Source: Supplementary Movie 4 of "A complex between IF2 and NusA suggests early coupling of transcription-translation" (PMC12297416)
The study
The authors track single molecules of translation initiation factors and initiator tRNA in living, growing Escherichia coli, to measure how they bind and leave ribosomes.

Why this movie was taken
It is an example of the raw data and tracking for initiation factor IF3. Wild-type cells make a few copies of HaloTag-IF3 from a plasmid, labelled with the dye JFX549, beside the normal unlabelled IF3. Cells grew into a mini-colony on an agarose pad at 37 °C. Top: fluorescence; bright spots are labelled molecules. Middle: phase contrast image used to find the cells. Bottom: fluorescence with cell outlines (orange) and computed trajectories, coloured by a two-state diffusion model (cyan slow, magenta fast). Tracks are built in a cell only from when it has at most one detected spot. Camera exposure 5 ms per image, with a 3 ms laser pulse (546 nm). No clock or scale bar is shown.

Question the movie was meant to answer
How do single IF3 molecules move inside living cells, and does a molecule's motion change along its track?

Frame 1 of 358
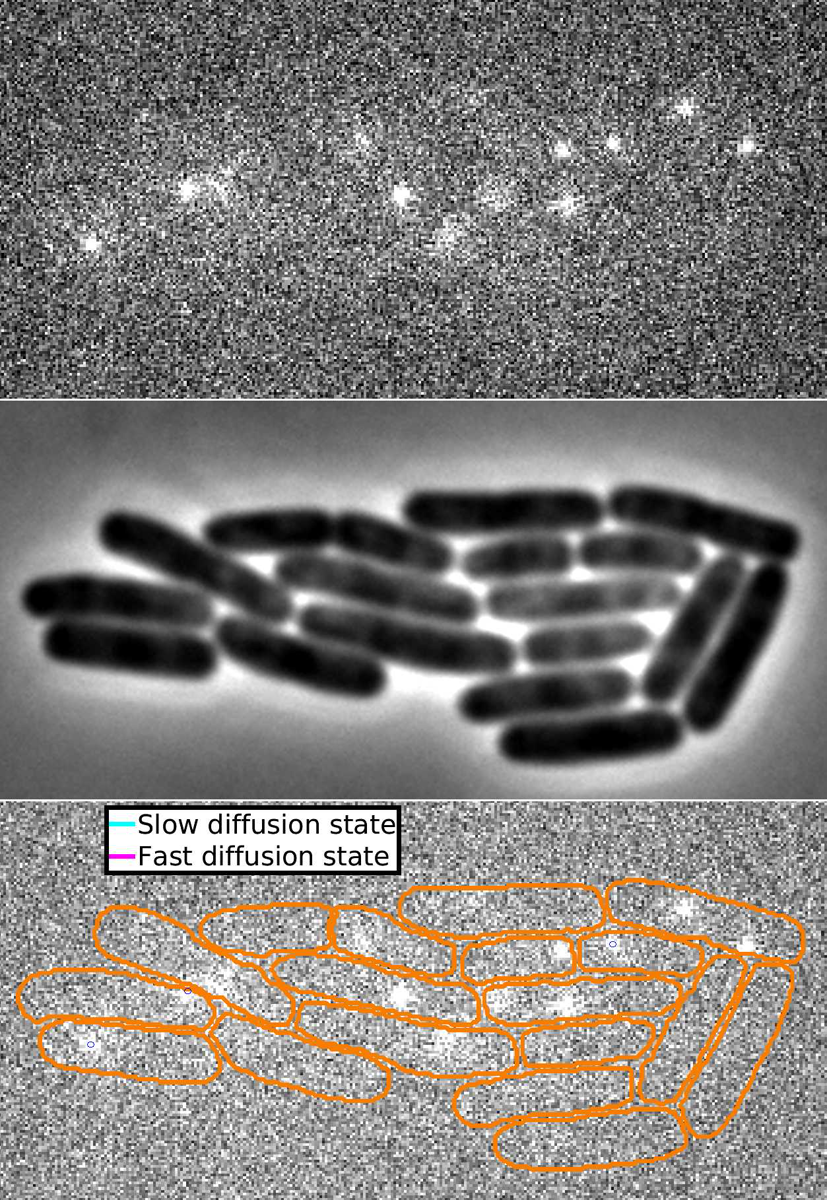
These are *Escherichia coli* cells in a small colony, probably descended from one or a few founders, each using ribosomes to build the protein it needs to grow. IF3 binds the small (30S) ribosomal subunit, keeps the large (50S) subunit from joining too early, and helps check that initiator tRNA is paired with a proper start codon. Other work indicates that it leaves around the time the 50S joins, so each molecule should cycle between ribosomal subunits and the cytoplasm. Free HaloTag-IF3 is a small protein and should diffuse fast, while a 30S subunit, especially one on mRNA, should slow it down. Motion can therefore report binding, although diffusion alone does not identify the partner.

About eighteen closely packed, intact rods are present, some lying end to end like recent sisters. JFX549-labelled IF3 is sparse, with roughly ten signals and no clear spot in many cells; the unlabelled IF3 is invisible. Some molecules are compact, others smeared, as expected if some move appreciably during the 3 ms pulse, though defocus could also blur them. The cell at the upper right holds two spots, so it cannot be tracked yet. Small circles mark detections in three cells, but no trajectory exists, so no molecule's binding state can be read yet.

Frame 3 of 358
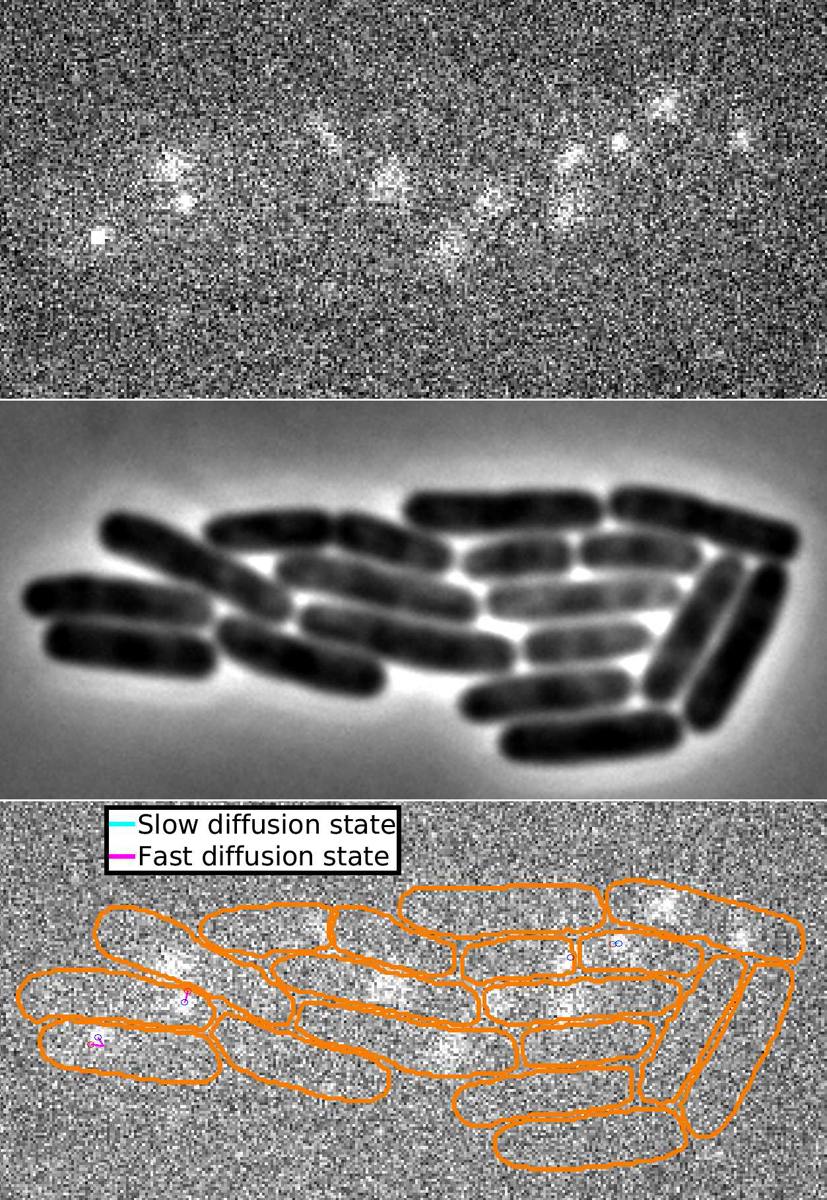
IF3 is already moving through the cytoplasm, and two molecules in neighbouring cells at the left end of the colony now have short trajectories assigned to the fast state. Each takes steps of very roughly a quarter of a cell width between exposures and changes direction, as expected for a random walk. These molecules are probably free or only briefly in contact with ribosomal subunits, although two steps are weak evidence for either. In the short cell near the right end, a third tracked IF3 barely shifts and stays compact. That would fit a molecule held on a 30S subunit, but its track is too short to tell.

In the upper row, one untracked IF3 seems to pass between two end-to-end rods: its signal leaves the right rod and now lies as a smear at the junction, mostly on the left rod's side. These sisters may therefore still share cytoplasm through an unclosed septum. In a central cell, a compact spot spreads out, which could be IF3 release, faster motion or defocus. The cells themselves do not change, because growth is negligible over these milliseconds.

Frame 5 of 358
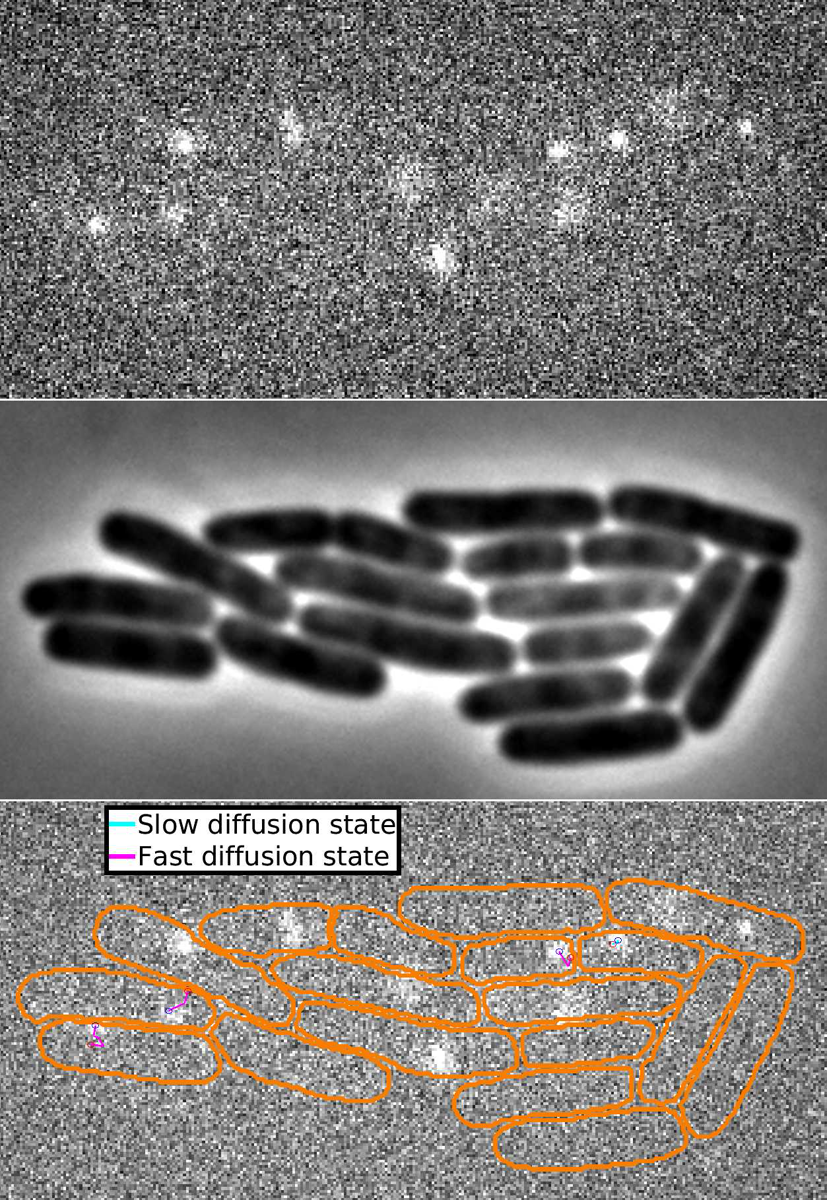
IF3 molecules in the same colony keep behaving differently over these roughly 10 ms, as expected if some roam the cytoplasm while others are held on a larger partner. In the two cells at the left end, IF3 continues in the fast state, with each path still changing direction; one molecule turns away from its cell's edge and moves back inside. A new fast trajectory begins in a short cell near the right end. In the adjoining short cell, IF3 stays compact and almost stationary, now strengthening the case for slow motion. A 30S subunit is the likely partner, but the track cannot show which one.

The untracked IF3 at the junction of the two upper rods completes its passage into the left rod, moving about half a cell width in one exposure and little in the next. No signal remains in the rod it came from, as expected if one molecule crossed. Elsewhere, a diffuse signal in a lower central cell becomes compact, which could mean capture or simply a return to focus. Neither the short step nor the sharpening is enough to establish binding, since a random walk also includes short steps.

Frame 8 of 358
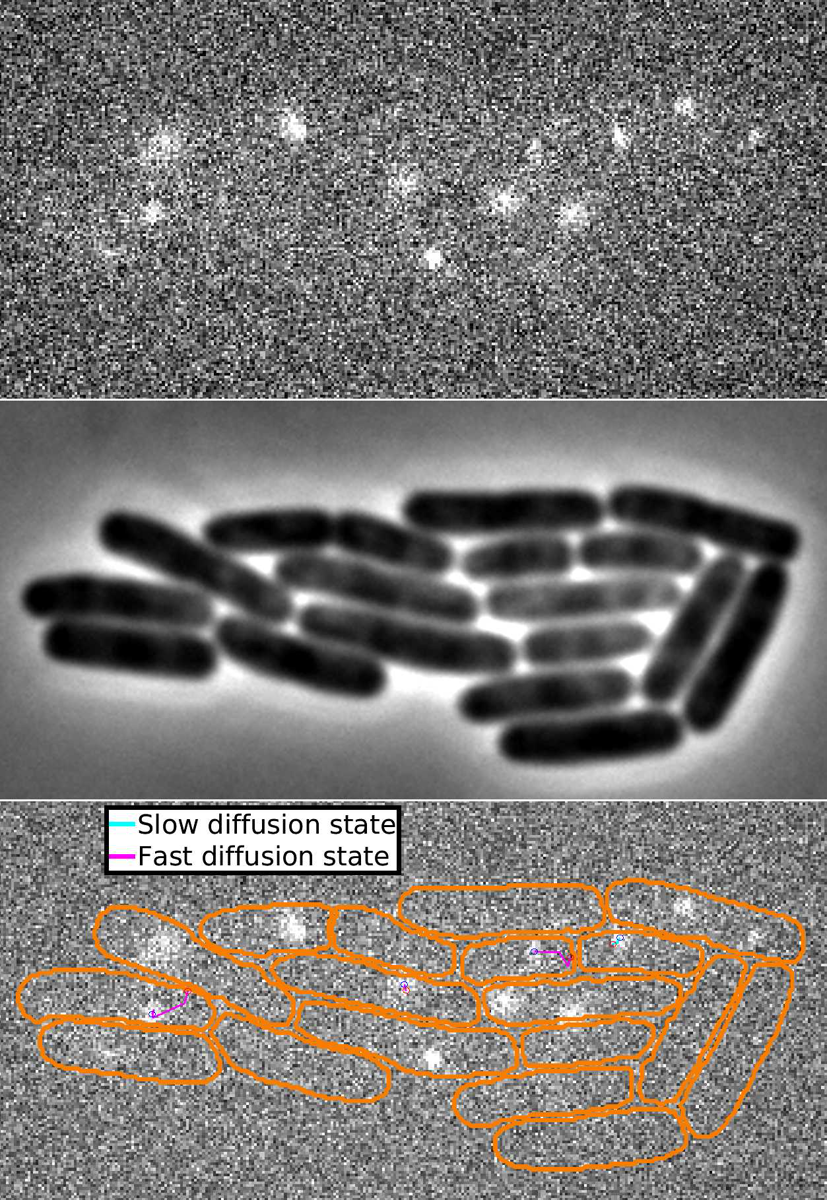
IF3 molecules mostly keep their own kind of motion over these roughly 15 ms, so each probably stays in one binding state longer than a single exposure. In the short cell near the right end, the slow-state IF3 still holds its place, while in the adjoining cell the fast-state IF3 leaves the pole and travels along the cell for more than half a cell width. A small free protein could do this easily, whereas IF3 on a 30S subunit tethered to mRNA should barely move.

In the lowest cell at the left end, the fast track stops as IF3 fades to a faint streak, probably by rapid motion or leaving focus, although bleaching is possible. In the upper-left cell, compact IF3 smears and then spreads, fitting release without proving it. In the lower central cell, the signal that sharpened earlier stays compact, yet it shifts by about a quarter of a cell width per exposure and keeps turning back. Those steps are several times those of the slow-state molecule, so sharpness alone does not mean binding; it has no track. A new track begins in the central cell above it, too short to interpret.

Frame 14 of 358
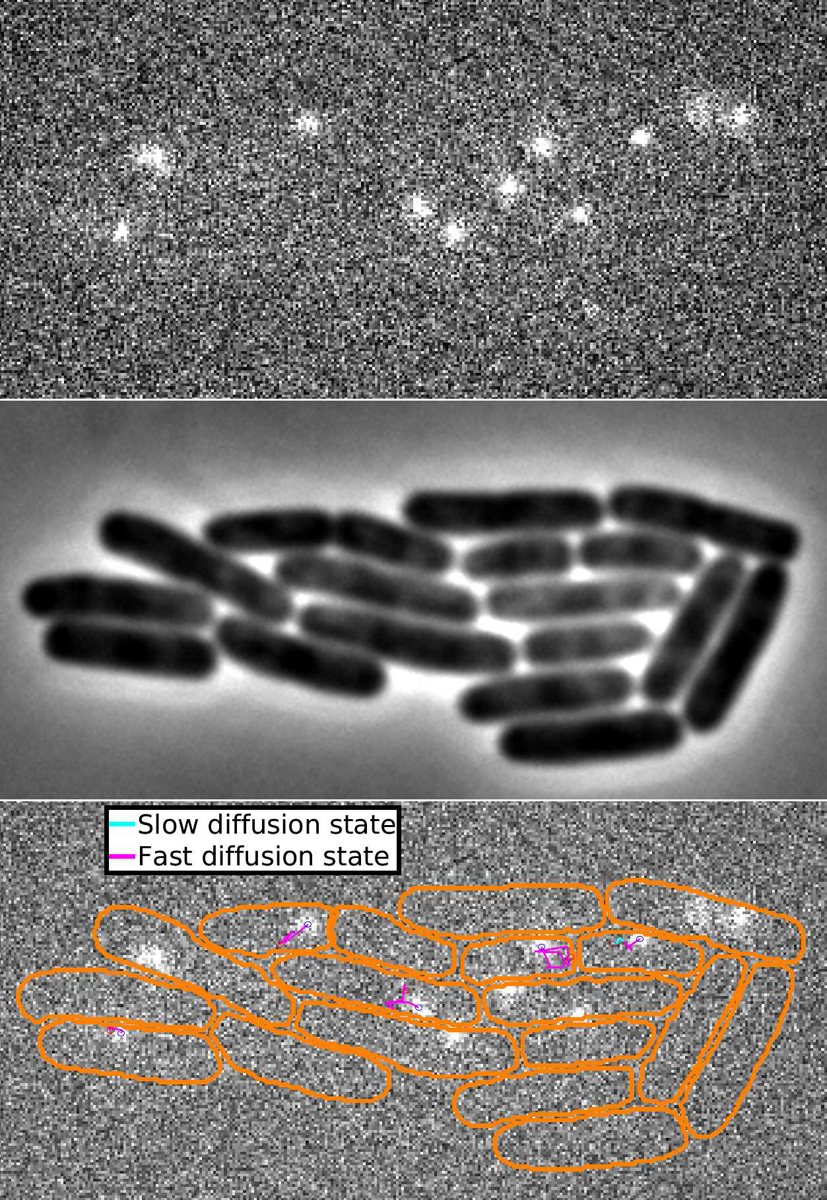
IF3 in the short cell near the right end now appears to change its binding state. After holding still in the slow state, it takes longer steps that the model assigns to the fast state, so one track carries both labels. Release from a 30S subunit is the likely cause, perhaps as initiation completes, but a released 30S carrying IF3 could also move faster, and these few steps cannot separate them.

In the adjoining cell, IF3 stays fast yet keeps turning back within the end of the cell near its pole, so fast diffusion need not carry a molecule far. New fast tracks run in two central and upper cells and in the lowest left cell, where a clear signal returns after fading, which argues against bleaching as the reason for that earlier loss. Its upper neighbour's IF3 instead fades and disappears, by bleaching or loss of focus. In the lower central cell, untracked IF3 smears once and then becomes compact again near the edge, while still moving about a quarter of a cell width per exposure.

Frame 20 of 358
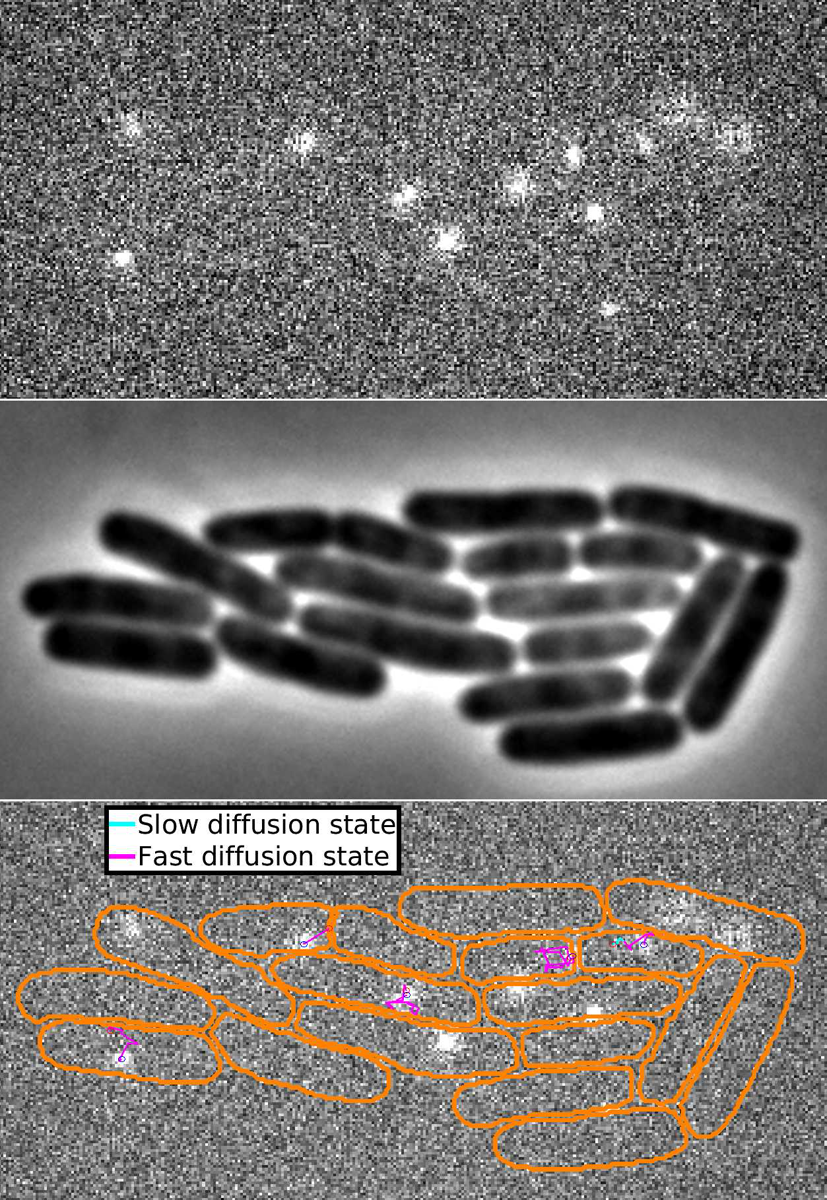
IF3 crosses again between the two end-to-end rods in the upper row and returns, so this pair probably still shares cytoplasm through an unclosed division septum. The molecule leaves the left rod, lingers about 20 ms in its partner, then comes back across the junction within about 30 ms overall. With its entry from the right rod at the start of the movie, that makes three passages. The rod it leaves is empty each time, so one molecule is the simplest reading, although repeated swaps between two molecules could look similar. The fast track resumes on its return, probably because the outlines treat the pair as separate cells.

In the short cell near the right end, the IF3 that switched from slow motion keeps its fast label but makes little net progress, and in the adjoining cell IF3 still roams near one pole. The lowest left cell's IF3 moves from one side toward the other. In the upper-left cell, the smeared molecule travels to the pole, sharpens there and moves off again, so pausing or confinement by the cell wall could mimic brief binding. No new slow-state segment is evident.

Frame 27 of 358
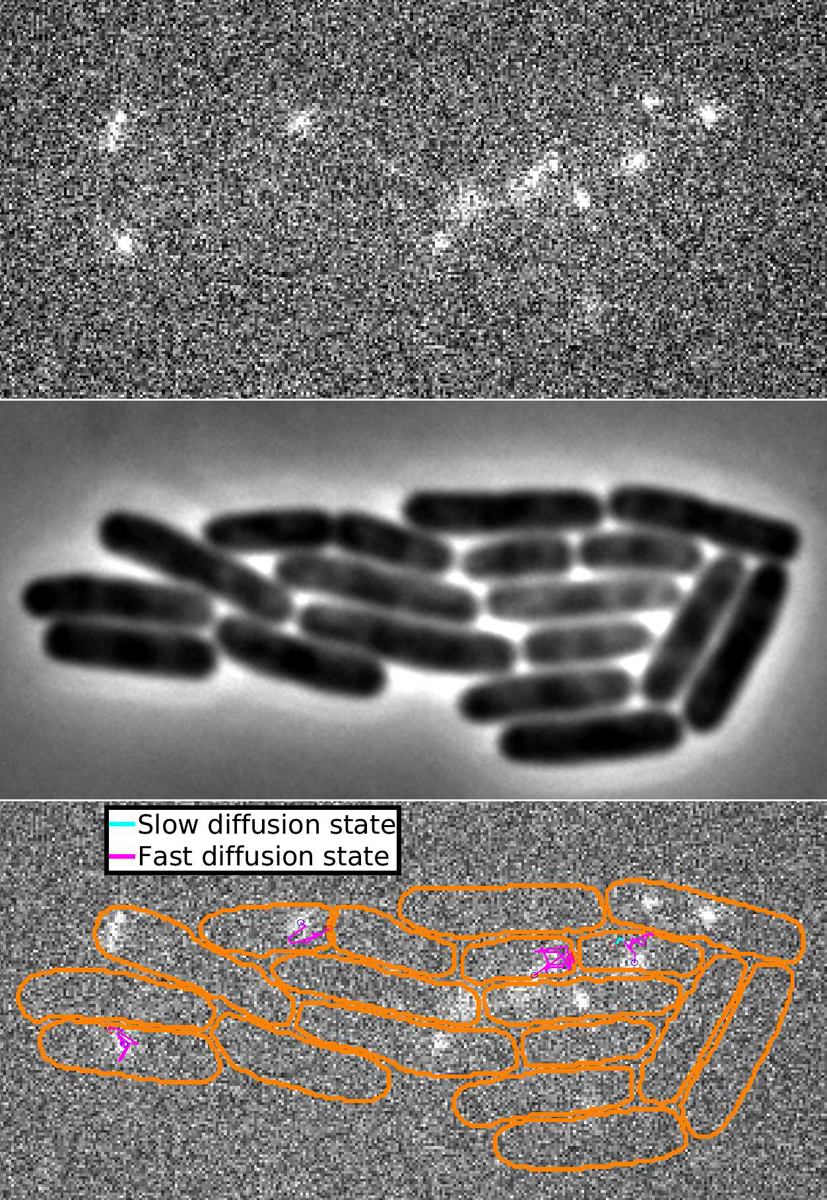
IF3 in the central cell now roams toward one pole. It holds near mid-cell, then smears and moves along the rod by more than a cell width in about 20 ms. Its fast track ends as it blurs, so the tracker probably lost a quick or defocused molecule. Release from a partner could explain the speed-up, but so could a random run of long steps.

The lower central cell's untracked IF3 shows how a fast molecule can look settled: it stays compact and makes almost no net progress, yet shifts about one sixth of a cell width per exposure, as far as some fast-state molecules do. Its confined stay is therefore poor evidence for a 30S partner. In the upper right cell, one smeared IF3 sharpens and then takes shorter steps, a candidate capture, though two spots keep that cell untracked.

The short cells' IF3 molecules remain in the fast state but gain little ground. The upper-row IF3 stays on its side of the junction, and no track gains a new slow segment.

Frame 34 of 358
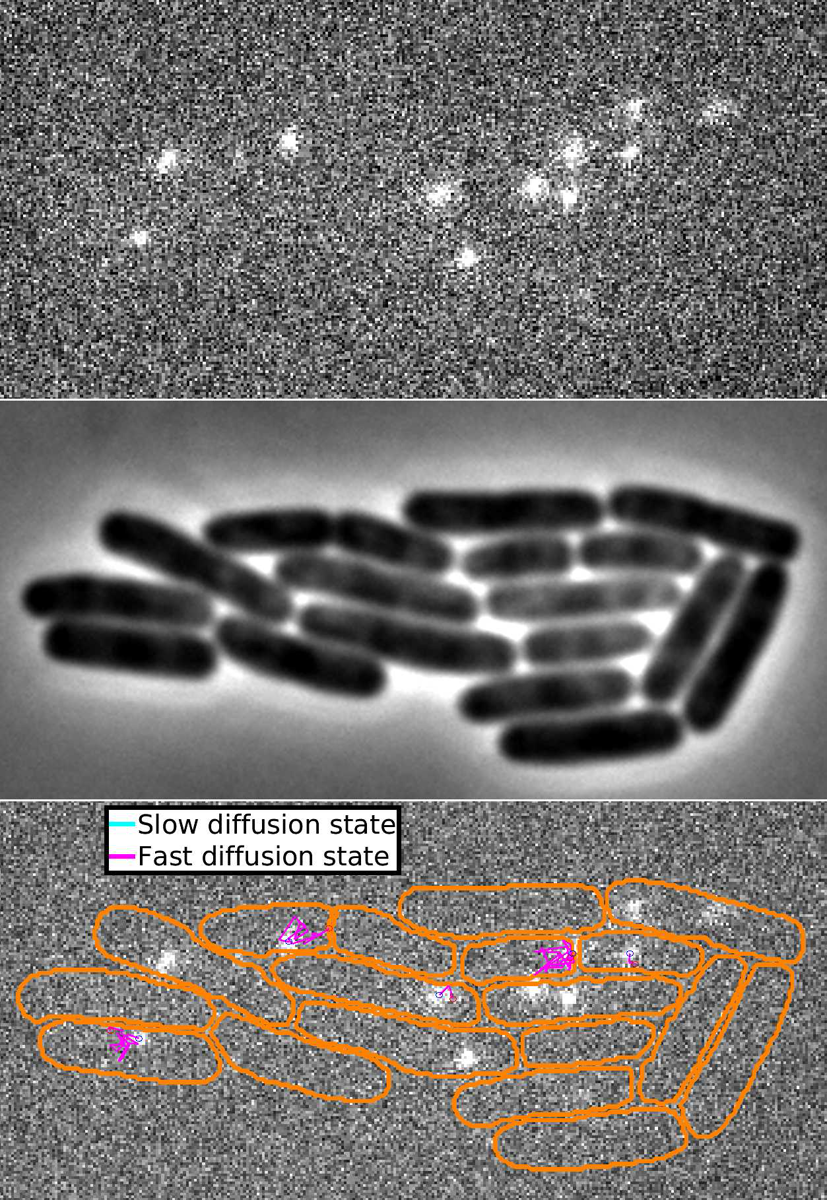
IF3 in an untracked rod, the one below the two short cells, now shows how blur and binding can be confused. It holds two labelled molecules. The one near mid-cell is compact, smears for about two exposures with little travel, and sharpens again for about 20 ms while drifting a third to half of a cell width toward its companion. Since it had been sharp nearby just before, a brief loss of focus explains the sharpening at least as well as capture. Its companion keeps to small steps, as expected on a large partner such as the 30S subunit. With two spots present, though, the model assigns neither a state.

In the lower central cell, IF3 accumulates more than half a cell width of movement in steps as long as those of fast-state molecules, which argues against attachment to a large partner.

In the short cell near the right end, the track that switched states ends as IF3 blurs, and a new fast track begins once it sharpens. IF3 in the central cell likewise regains a fast track near the pole, so bleaching did not end its earlier one. In the upper-left cell, IF3 leaves the pole and moves along the rod.

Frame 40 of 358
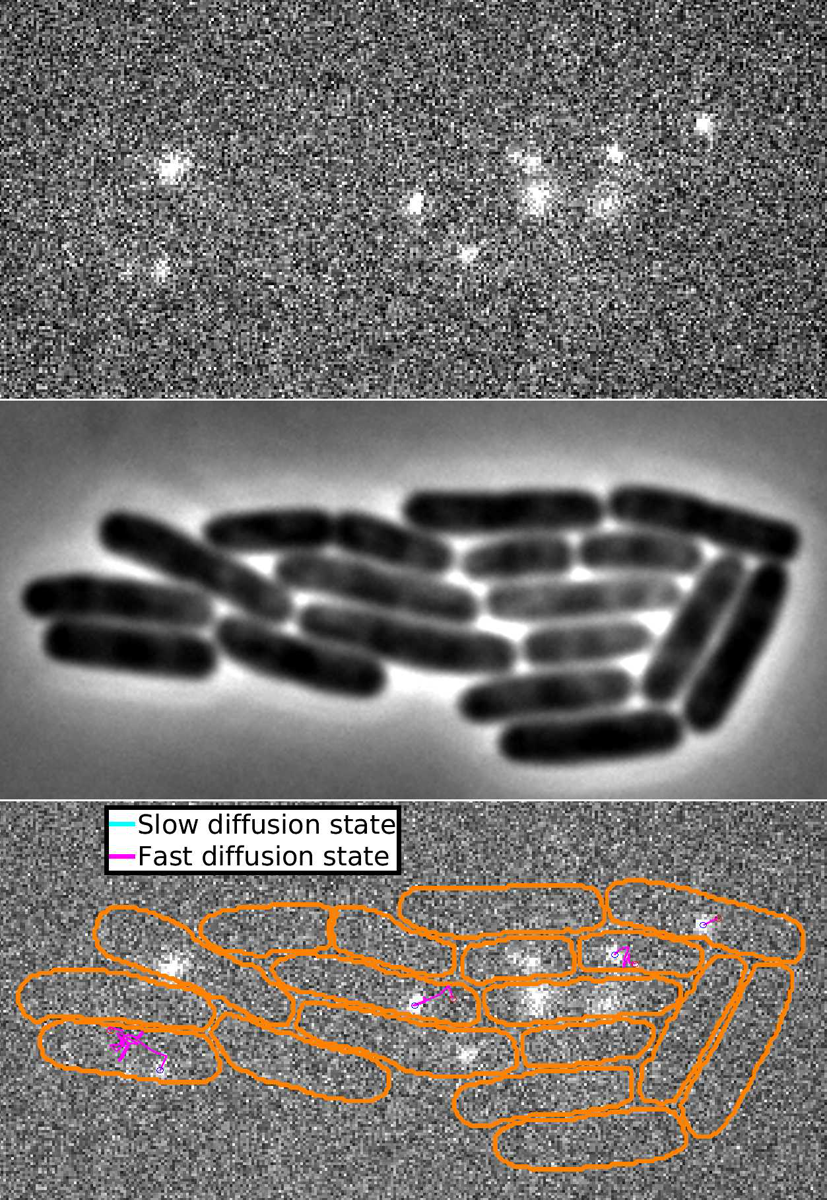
One of the two IF3 molecules in the rod below the short cells now moves on. The mid-cell molecule, compact until now, steps away, blurs over several exposures and ends about a cell width further along. Release from a 30S subunit would do this, though defocus could cause the blur and it had already been drifting. Its companion holds one place throughout, in a signal that stays compact until it broadens at the end, so this cell probably contained one bound and one mobile molecule.

In the upper-row rod, IF3 stays compact and drifts only about a third of a cell width in 20 ms, then vanishes in one exposure, by bleaching or leaving focus. Its track is labelled fast throughout, so such a lull need not count as binding.

In the adjoining short cell, IF3 smears along the rod and its fast track ends. The upper right cell goes from two blurred signals to one compact spot, so tracking begins there, in the fast state.

